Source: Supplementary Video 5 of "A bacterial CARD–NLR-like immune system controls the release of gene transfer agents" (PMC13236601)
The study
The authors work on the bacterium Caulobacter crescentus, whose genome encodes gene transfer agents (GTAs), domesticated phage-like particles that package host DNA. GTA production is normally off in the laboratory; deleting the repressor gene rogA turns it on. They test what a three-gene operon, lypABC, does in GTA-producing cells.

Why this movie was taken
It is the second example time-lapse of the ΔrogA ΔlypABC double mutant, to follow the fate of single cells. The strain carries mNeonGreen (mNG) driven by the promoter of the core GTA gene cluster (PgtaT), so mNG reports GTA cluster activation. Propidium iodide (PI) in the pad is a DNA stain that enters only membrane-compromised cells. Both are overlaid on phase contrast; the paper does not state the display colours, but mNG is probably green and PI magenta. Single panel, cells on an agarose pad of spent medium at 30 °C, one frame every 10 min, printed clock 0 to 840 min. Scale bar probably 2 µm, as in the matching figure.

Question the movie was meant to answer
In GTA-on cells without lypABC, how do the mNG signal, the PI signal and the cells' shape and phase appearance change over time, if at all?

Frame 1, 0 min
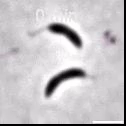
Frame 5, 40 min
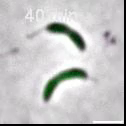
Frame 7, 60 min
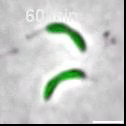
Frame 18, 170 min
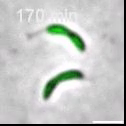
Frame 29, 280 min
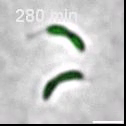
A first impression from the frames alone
Both GTA-on cells abruptly shorten by about 10-12% and stay intact. Frames: each cell grows, then loses about a tenth of its length within 10-20 min, about 40 min apart. Neither swells, pales or gains visible PI, and neither regrows for the next 12 h. Established: bacterial walls are stretched by turgor and recoil when it falls. Inference: a small inner-membrane lesion made by the GTA programme (holin-like or pinholin-like) depressurises the cell upstream of, and independently of, lypABC. The lytic step would then be two-stage, and this mutant would expose the first stage. The background mentions no such stage.

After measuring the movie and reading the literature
GTA-making cells abruptly shrink but stay intact
Caulobacter cells that switch on gene transfer agents but lack the lysis genes lypABC stop growing and suddenly shorten by about a tenth while keeping their fluorescent protein (3 of 3 cells); the source paper already reports this as "cell pole contraction" but gives no size and no cause.

Said first: turgor was not measured, no movie shows GTA-off cells, and the tests of cause (membrane-potential dye, osmotic shock, envelope marker) cannot be run here.

What is seen. Both cells elongate while the GTA reporter switches on, then shorten sharply: the lower from 54.8 to 48.1 px between 50 and 70 min, the upper from 50.6 to 45.4 px between 90 and 100 min and a little more after. Three thresholds give the same steps. They lose about 12% of length and 14% of projected area and never resume elongation. The cells contract 40 min apart, the background texture is unchanged and edges sharpen, so focus and drift are excluded. Video 4, the only other cell without lypABC, shortens 12% between 110 and 120 min. The count is 3 of 3.

mNG stays inside: integrated green changes by -1% in the upper cell and -3% in Video 4, and rises in the lower cell. One measurement goes against a single moment of collapse: the reporter slows before contraction in 2 of 3 cells and rises through it in the third. Near-saturated display contributes in Video 4.

With lypABC present, 3 of 4 ΔrogA cells shorten by 4-10% before mNG is lost; the fourth (Video 2) cannot be resolved at 10 min sampling. These steps are smaller and more threshold-sensitive than in the mutant.

What is inferred. Loss of turgor with elastic recoil fits the size: E. coli walls are 9.6% longer before hyperosmotic shock than after, and permeabilised E. coli stop growing and shrink. A holin-like lesion is not supported: the authors found no canonical holin-endolysin homologues, and tomograms show an intact inner membrane in this mutant. Energy failure after genome packaging would serve as well, and retraction of the cytoplasm within the envelope is not excluded.

Novelty. The paper already states that in these cells mNG appears "followed by cell pole contraction", similar to ΔrogA but without ghosts, and cites these movies; Extended Data Fig. 1b shows before and after. The event and its occurrence without lypABC are therefore in print. What I did not find there is its size, the retention of mNG, or a turgor reading. The text lists mNG loss before contraction in ΔrogA, whereas 3 of 4 cells here suggest the reverse. That is a modest lead for faster imaging, not a finding.

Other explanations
Percentages are rough and 1 concerns upstream cause, so it overlaps the best explanation.
1. Energy or metabolic collapse after genome digestion and packaging (the authors' suggested cause of death), with turgor lost passively. For: packaging occurs in this mutant; reporter slows first in 2 of 3 cells. Against: the step is abrupt; the lower cell still gained mNG. About 45% as the cause; untested.
2. Cytoplasm retreating from the poles within an unshortened envelope. For: the authors' phrase "cell pole contraction". Against: the phase outline moves with the stalk attached and no pale gap is resolved, but resolution is low. About 20%; needs an envelope marker.
3. Focus, tilt or drift. Against: unsynchronised steps, stable background, sharper edges, retained mNG. Under 3%.
4. Threshold shift from mNG spill. Against in ΔlypABC: same step at three thresholds. It does matter for the smaller ΔrogA steps.
5. Division. The upper cell is constricted, but the lower and Video 4 cells contract as much and none separates. Under 3%.

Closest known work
Nearest: PMC13236601 (source, opened): same event, same movies, same strains. Left over: the measured size, mNG retention, and the timing in ΔrogA (3 of 4 cells).
PMC8418109 (opened, passages): E. coli, hyperosmotic shock; walls 9.6% longer unshocked. Similar size; different cause and organism.
PMC5509375 (opened, passages): LL-37 on E. coli; growth arrest and shrinkage with permeabilisation, ascribed to osmolyte loss. External peptide, and a DNA stain enters at about the same time, unlike here.
PMC10865782 (opened, passages): lambda holin rafts and plasmolysis-bay-like spots; no whole-cell shortening found in the passages searched.
PMC9632790 and PMC11150451 (opened, passages): Caulobacter GTA production; no contraction found in them.
PMC3423380 (abstract opening only): Rhodobacter GTA lysis.
PMC12247992, preprint: not available.

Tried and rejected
Focus, drift, tilt: rejected. Threshold artefact: rejected for the ΔlypABC steps; for ΔrogA it cut my first estimate (about 10% in both Video 3 cells, all four cells shortening first) to 4-10% in 3 of 4 cells. My first statement that the reporter stops at contraction is withdrawn. Loss of mNG at contraction in ΔlypABC: rejected. Abrupt PI entry at contraction: not seen. Pole retraction from the envelope: no gap seen, not excluded. PI-bright late frames and fragmented ghost masks were not interpreted.

